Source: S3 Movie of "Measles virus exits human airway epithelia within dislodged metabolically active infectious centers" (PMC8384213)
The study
The authors grow well-differentiated primary human airway epithelial cells (HAE) from lung donors at an air-liquid interface, infect them from the basolateral side with a recombinant wild-type measles virus (IC-323 strain) expressing green fluorescent protein (MeV-GFP), and study how infectious virus leaves the epithelium. They call a group of neighbouring infected cells an infectious center.

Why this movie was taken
It is part of the examination of material recovered from the apical surface. An infectious center was collected by apical wash of infected HAE 14 days after infection, resuspended in Opti-MEM Reduced Serum medium, and filmed by confocal microscopy two days later. Single panel: green is GFP from MeV-GFP, marking infected cells; the grey image appears to be transmitted light (not stated). The printed clock runs from 0 to 6 min 33.855 s over 110 frames, about 3.6 s apart if evenly spaced. Printed scale bar 100 µm.

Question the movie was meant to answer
What is the condition of the collected infected cells, and what, if any, activity can be seen over several minutes?

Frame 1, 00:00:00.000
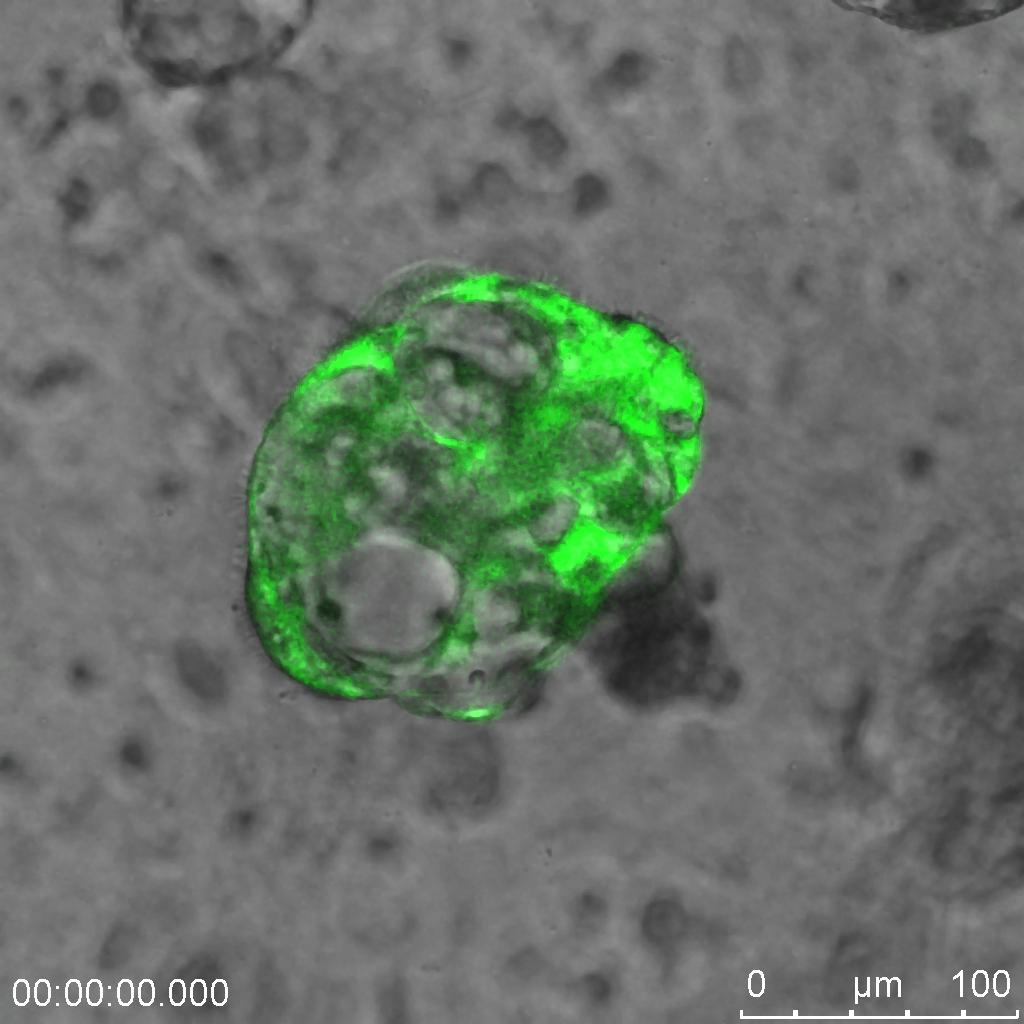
Human airway epithelium is a polarized sheet of ciliated, secretory and basal cells, in which tight junctions seal the cells together and apical cilia move mucus. In earlier work, measles virus entered these cells basolaterally through nectin-4 and then passed directly between neighbours, building infectious centers with little cell lysis. Here one such center has come off the sheet and spent two days in medium, and the movie asks whether its cells are still alive and active.

The cells remain together as a compact, rounded body about 160 µm across. Many hold GFP, so they have expressed viral genes, and the sharp outer edge with little signal in the medium suggests that most membranes still retain cytosolic protein. GFP brightness differs between regions, probably reflecting different expression levels and cell thickness in the optical section. A fine fringe on parts of the outer surface looks like cilia, which would mean apical faces point outward, as in airway spheroids. The GFP-free rounded spaces inside, the largest about 45 µm wide and containing two dark particles, could be fluid-filled lumens or swollen vacuoles. Dark material stuck to one side is probably dead cells or mucus. A still frame cannot show whether the cilia beat; at 3.6 s intervals, individual strokes will be undersampled, but transport or rotation they drive could show.

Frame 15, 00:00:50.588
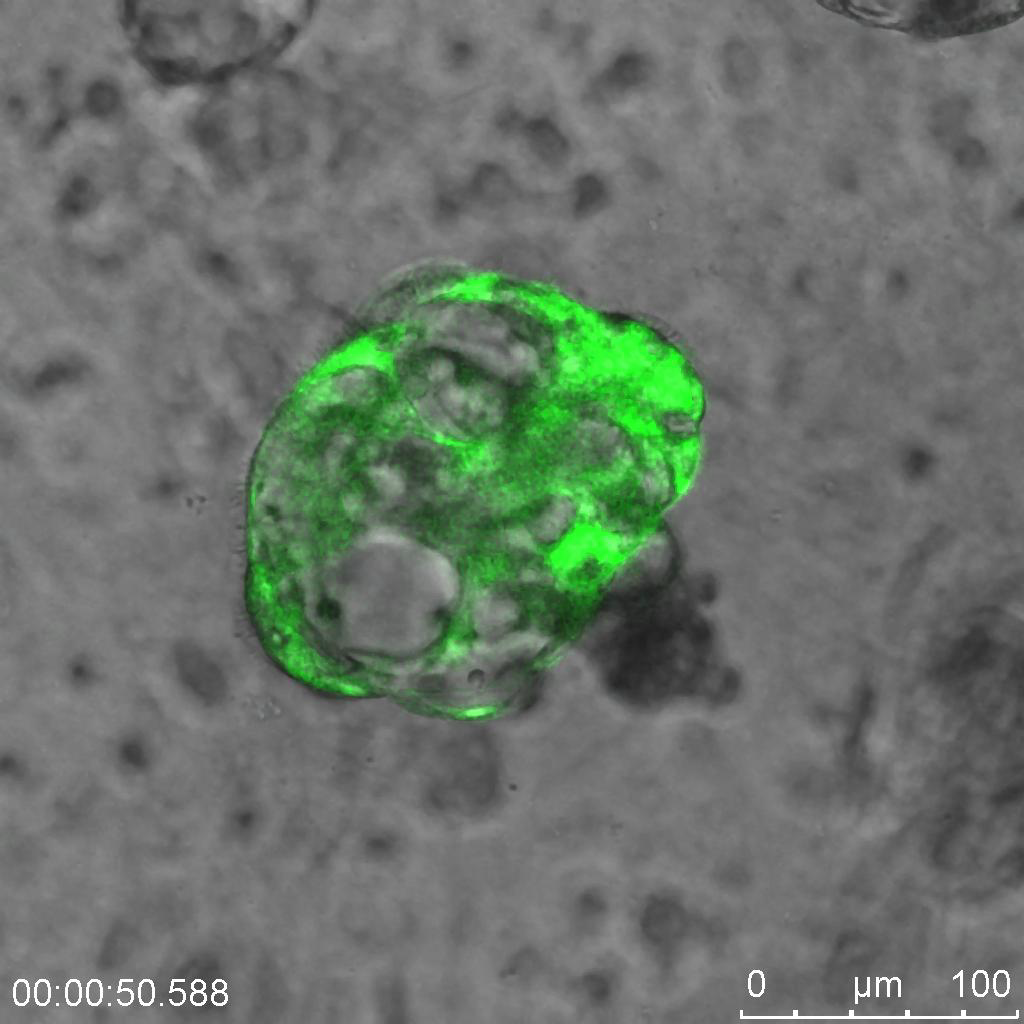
The infectious center pumps the medium around it while its cells stay joined and keep their GFP. Small particles do not jiggle at random: they stream away from its GFP-bright shoulder in an arc, and others slip around the pole next to the largest space, at about 0.3 µm/s, while larger settled debris stays put. Brownian motion or uniform drift would not bend the paths beside the body, so beating cilia are the likely pump, although convection may add to the flow farther away. If so, these cells still make ATP for dynein.

The hair-like fringe and the translucent cap along the upper edge support this, because they change outline in every sample, far more than debris or open medium does. The body itself neither rotates nor travels. Motile airway cilia are known to beat at about 9 Hz in ciliated airway spheroids (PMC5364668), far faster than this sampling, so single strokes are not seen.

A neighbouring body without visible GFP at the field's edge rolls or slides by several micrometres, so something also pushes on it.

The GFP-bearing cells show no blebbing, no new signal in the medium and no cell leaving. A small inclusion at the bright edge flattens, from either deformation or a slight focal change, and the two particles in the largest space stay in place, so its contents show no sign of being stirred.

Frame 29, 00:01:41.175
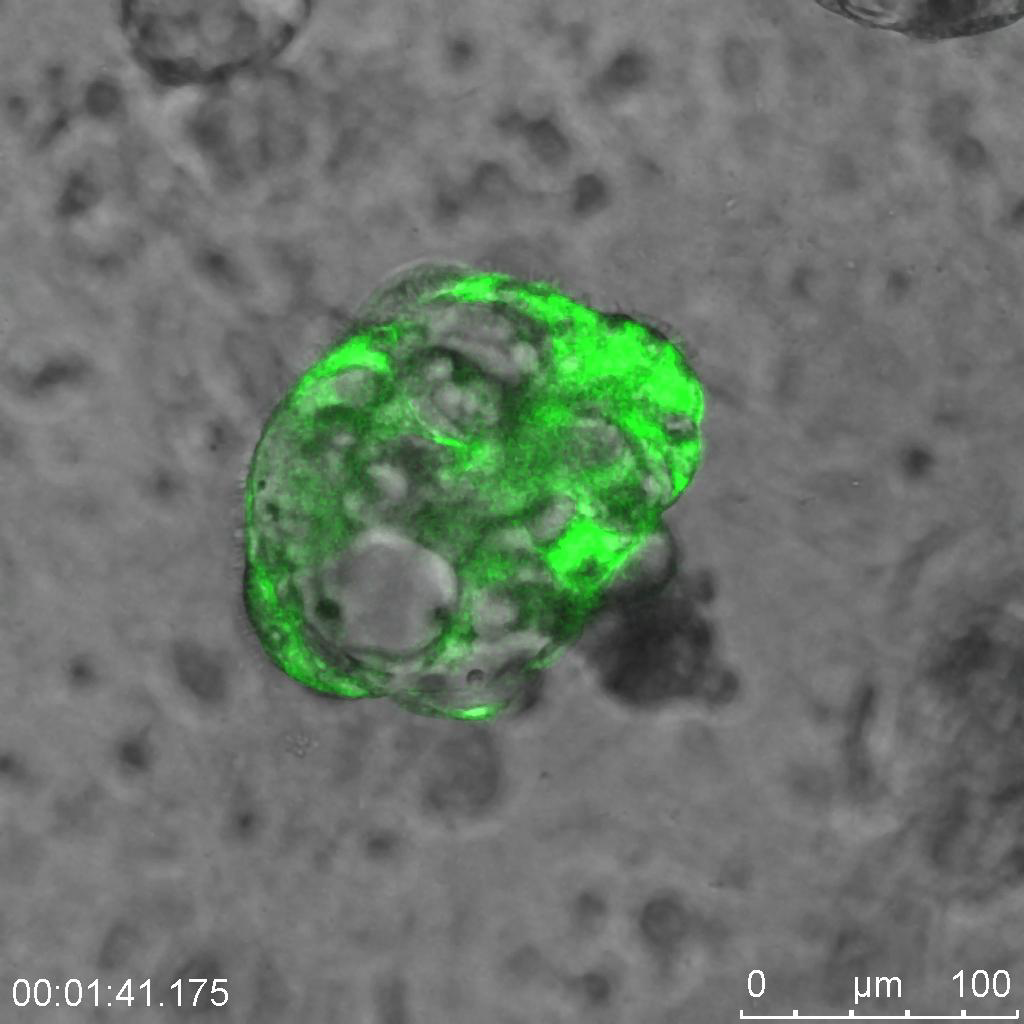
The infected cells keep their surface activity, their flow and their integrity into the second minute. The ciliary fringe still changes outline from frame to frame, including along the upper edge and bright shoulder, where it lies directly over GFP-bright cytoplasm. Some of these cilia therefore probably belong to infected cells themselves, which would mean that heavy viral gene expression has not yet dismantled the axonemes or exhausted the ATP supply. Overlap with an uninfected neighbour cannot be excluded in a thick body.

The medium carries particles along the same curved paths as before. They leave the GFP-bright shoulder and bend away over it at about 0.4 µm/s, and a loose clump is swept around the pole beside the largest space at about 0.3 µm/s, while larger debris stays put. Two separate streams that stay fixed beside the body point to local ciliary pumping; a weaker general drift of the medium is present as well. That one stream starts at GFP-bright cells strengthens the case that infected cells help drive it.

Inside, the rounded spaces keep their size and the two particles in the largest stay at its margin. Small shifts in GFP around the other spaces could be slow deformation or focus. GFP shows no sustained loss or leakage, and no cell detaches, arguing against widespread lysis during this interval.

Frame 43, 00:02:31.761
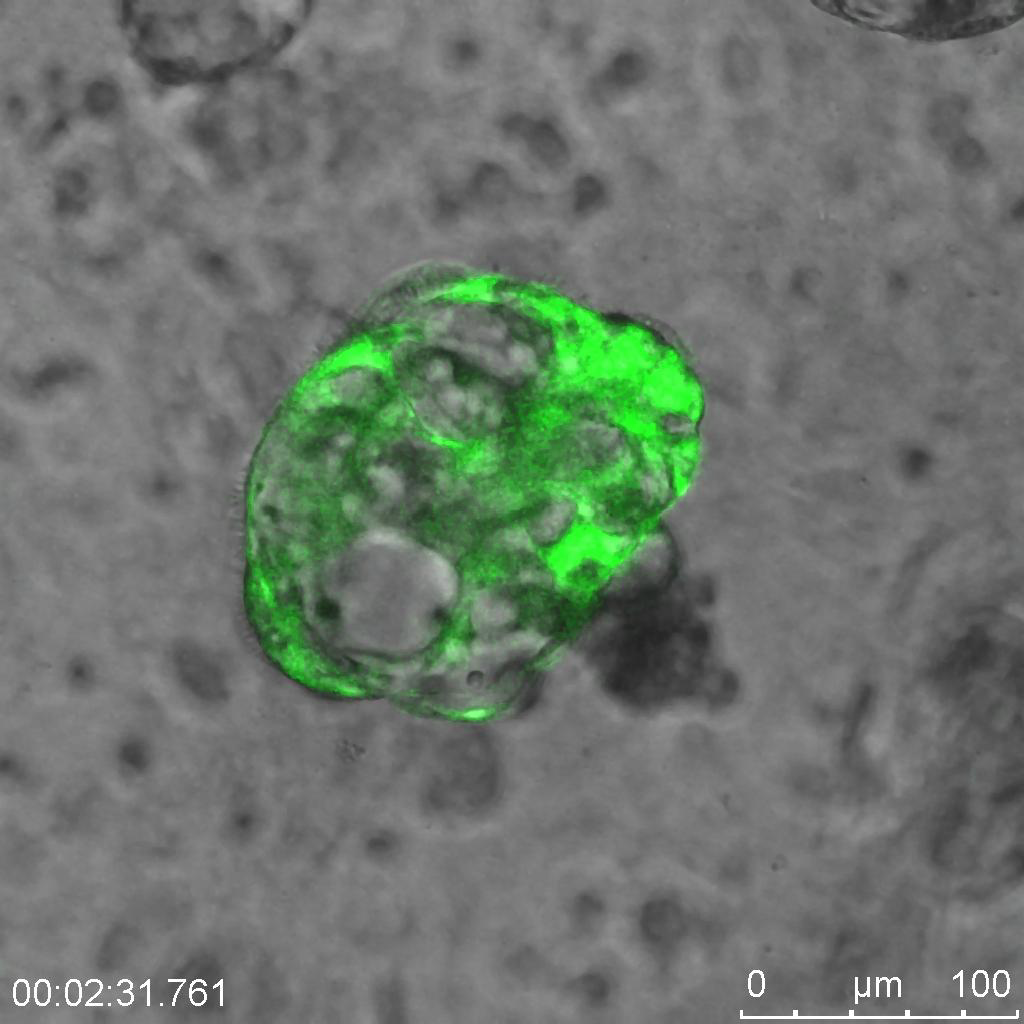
The infectious center stays alive at its surface and intact as a group of cells through two and a half minutes. Its fringe shows as a comb of fine, parallel hairs along one flank and as striations within the translucent cap. This supports reading the cap as a ciliary tuft, with its outline blurred or shifted by beating between samples.

A loose clump of particles just below the body moves steadily along it, covering about 15 to 20 µm in this interval, or 0.3 to 0.4 µm/s, too far for Brownian motion of something this size. It keeps its grouping as it goes, and fine particles still arc away from the GFP-bright shoulder across the body, so the two streams persist. Curved streams that stay anchored to the body fit ciliary pumping better than convection alone; the still, larger debris may simply be settled.

The infected cells hold their GFP with no progressive loss, and none rounds up or detaches. The folded compartment near the upper edge changes its internal contours slightly, from slow deformation or focus, while the largest space and its two particles remain unchanged, so it still shows no internal flow.

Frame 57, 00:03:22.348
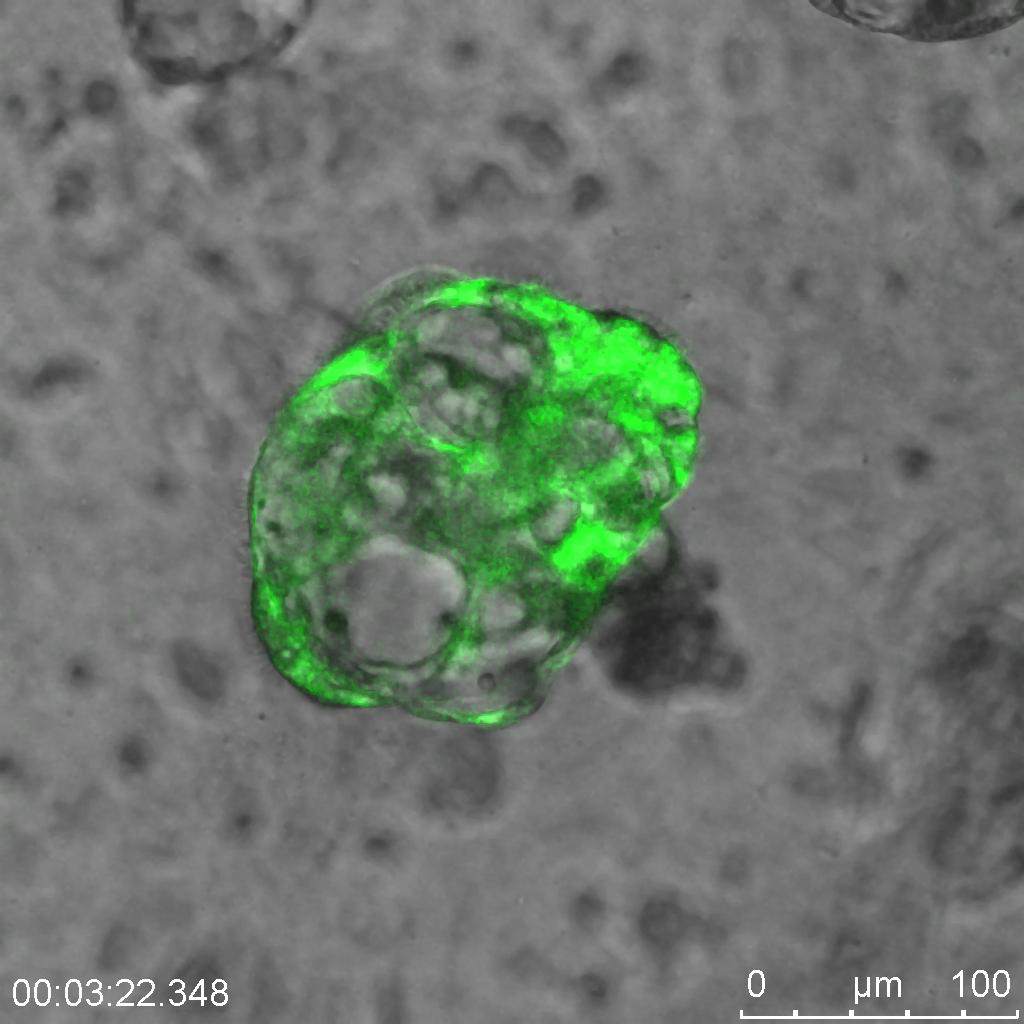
The infectious center now turns as a unit, by about 3 degrees, and slides by about 2 µm. Cells near the largest space move about 3 to 4 µm along the curve of the body, cells at the opposite edge shift the other way, and the dark material stuck to its flank swings with them. Settled debris and the neighbouring bodies stay put, so stage drift is not the cause. After three minutes without turning, the motion begins at about 3:04 and covers about 2 degrees in the next 11 s.

So abrupt a start fits a body lightly held to the dish that slips. Healthy airway spheroids are known to spin by ciliary beating (PMC5364668), so outward-facing cilia could supply the torque. However, the stream around the pole beside the largest space runs past the surface in the same sense as the turn, whereas a free body would recoil against fluid pushed by its own cilia. Cilia elsewhere, including above or below the section, or drag from the surrounding flow may therefore matter more. The flow shows no obvious surge when the turn begins, which favours a lost hold over a change in beating.

The cells move together without separating, so their mechanical connections still transmit force. GFP stays within them, and slight changes in internal contours could simply reflect a tilted optical section.

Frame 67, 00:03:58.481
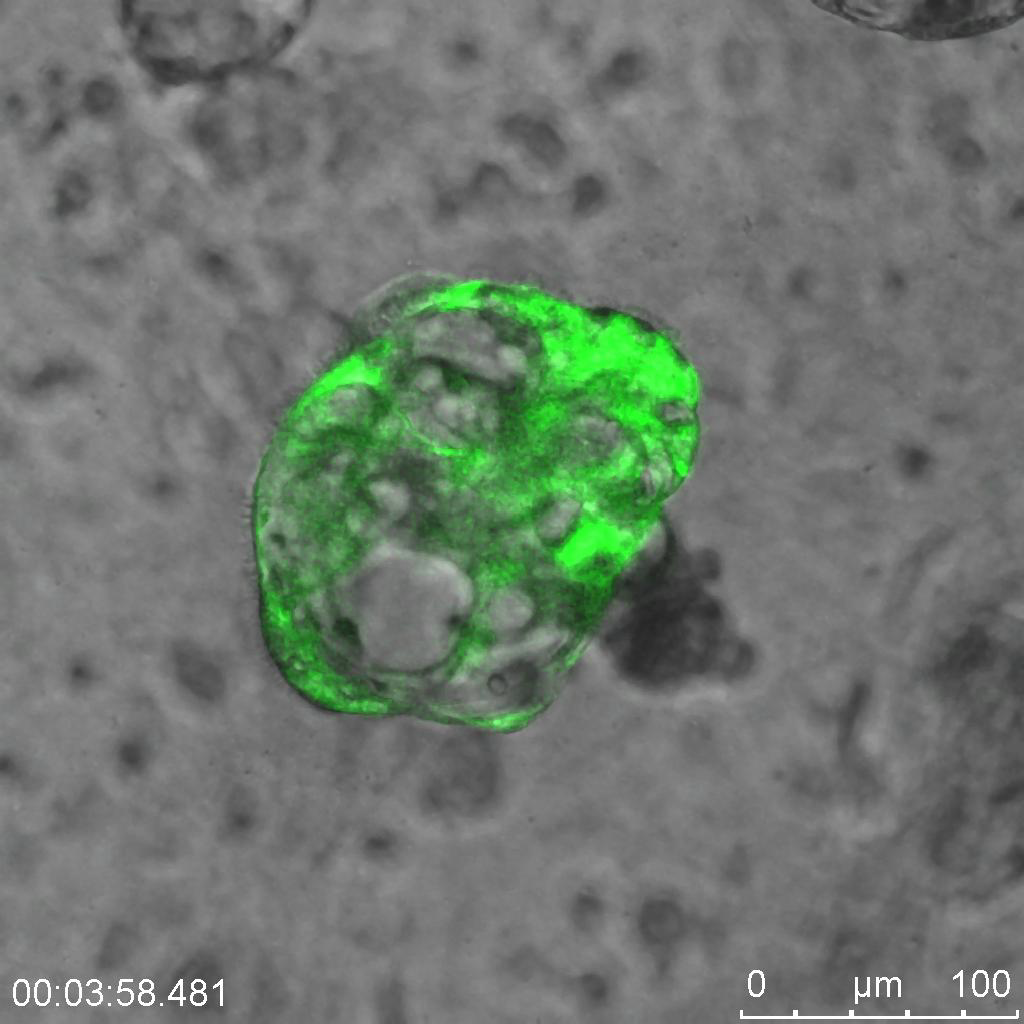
The infectious center keeps turning in the same direction, through roughly another 2.5 to 3°, but in steps. It gains about 1.5° in the first 11 s, nearly pauses from about 3:33 to 3:50, then moves on by a smaller step. Cells around the largest space travel about 4 µm along the curve of the body, the attached dark material swings with them, and the top edge moves slightly the other way, while neighbouring bodies and settled debris stay still. Stepwise motion fits a body that slips and catches on the dish or on the attached material better than a smooth, sustained torque.

The cilia show as a clear comb along the flank beside the largest space and within the cap. Particles still arc away from the GFP-bright shoulder at about 0.4 µm/s, and a larger one is drawn in toward the flank below that shoulder, as if feeding a recirculating stream. Pumping therefore continues through both the steps and the pause, so the pause need not mean that beating stopped. Cilia or the flow they raise could supply the force, but the movie does not show which.

The cells move together without gaps opening, and GFP stays within them. The particles in the largest space are carried with its wall, and the changed contours of the folded compartment probably reflect a slightly tilted section.

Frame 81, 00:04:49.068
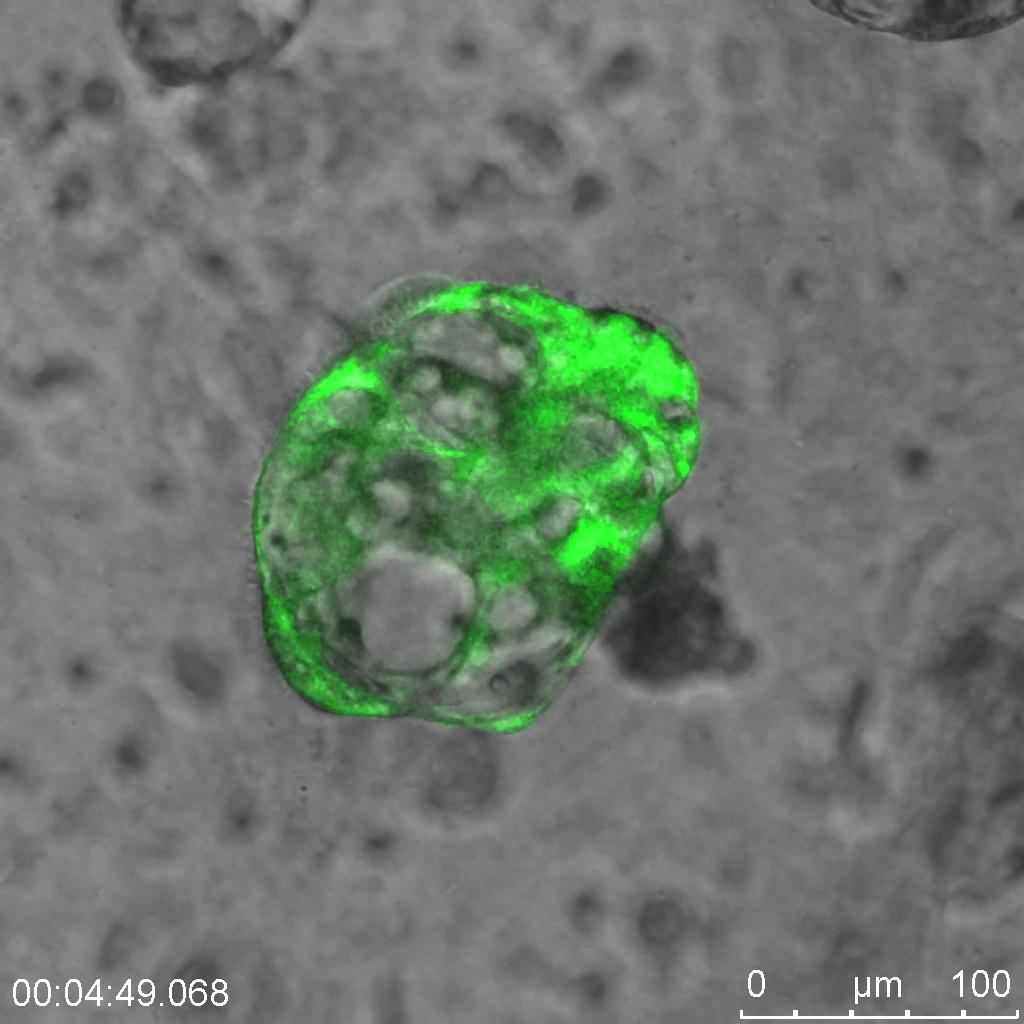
The infectious center has almost stopped turning, while it goes on pumping the medium. It creeps by only about half a degree in 50 s, so the largest space, its two particles and the small inclusion below it hold position to within about 1 µm, after moving about 4 µm in the previous 36 s. Particles still arc away from the GFP-bright shoulder at 0.3 to 0.5 µm/s and sweep around the pole beside the largest space, at much the same speed as during the turn. A stop in ciliary beating or the end of a passing flow is therefore an unlikely reason for the stall. More probably the body has caught on the dish or on the attached material, as expected if it was slipping before.

The fringe and translucent cap still change outline from frame to frame, which agrees with continued beating. The dark attached material also changes contour, its rounded lobes giving way to a more angular edge while its far tip stays put. It is probably loose mucus or dead cells being deformed or tilted.

The infected cells keep their GFP and remain joined. A small notch in one bright patch, with no GFP appearing outside, is more likely a change in the optical section than leakage.

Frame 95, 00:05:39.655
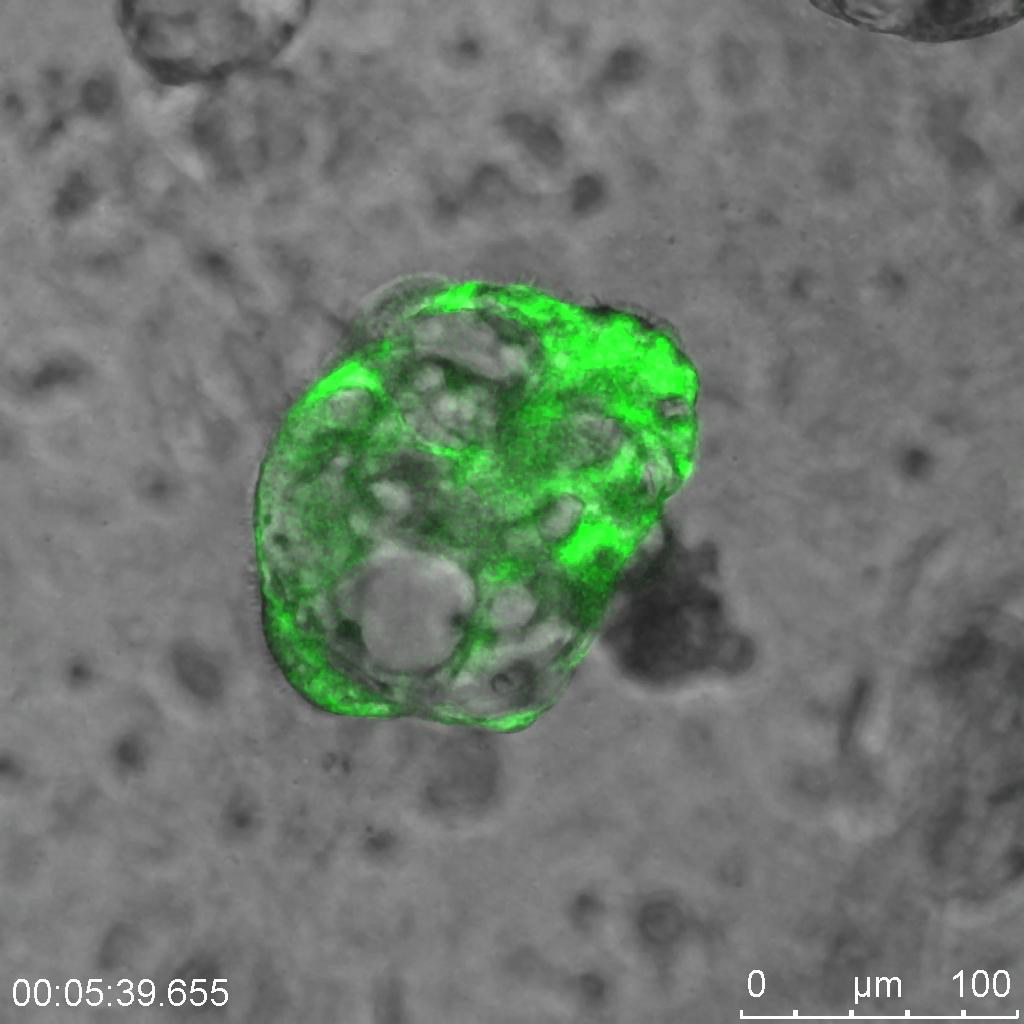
The infectious center stays stalled but active at its surface. The largest space, its two particles and the inclusion below it again move by no more than about 1 µm, and the attached dark material keeps its new angular edge, so the turn has neither clearly resumed nor reversed. The cilia have not stopped with it: the fringe and translucent cap still change outline, and separate hairs now stand out over the GFP-bright top edge and shoulder. A hold on the dish or on the attached material fits best, though it cannot be seen directly; opposing forces from different ciliated patches could add to it.

The flow has not faded either. Particles leave the GFP-bright shoulder, bend over and turn back down beyond it, and others sweep around the pole beside the largest space at up to about 0.5 µm/s, while settled debris stays put. Such a curl in the medium, held in place beside a still body, fits cilia pushing fluid past an anchored surface better than drift or convection. The fringe over the GFP-bright cells at that shoulder is the likely source, so infected cells probably contribute.

The infected cells remain joined and keep their GFP. A rounded space beside one bright patch becomes slightly clearer, probably from a small tilt or focus change. After more than five and a half minutes, there is still no sign of lysis or shedding.

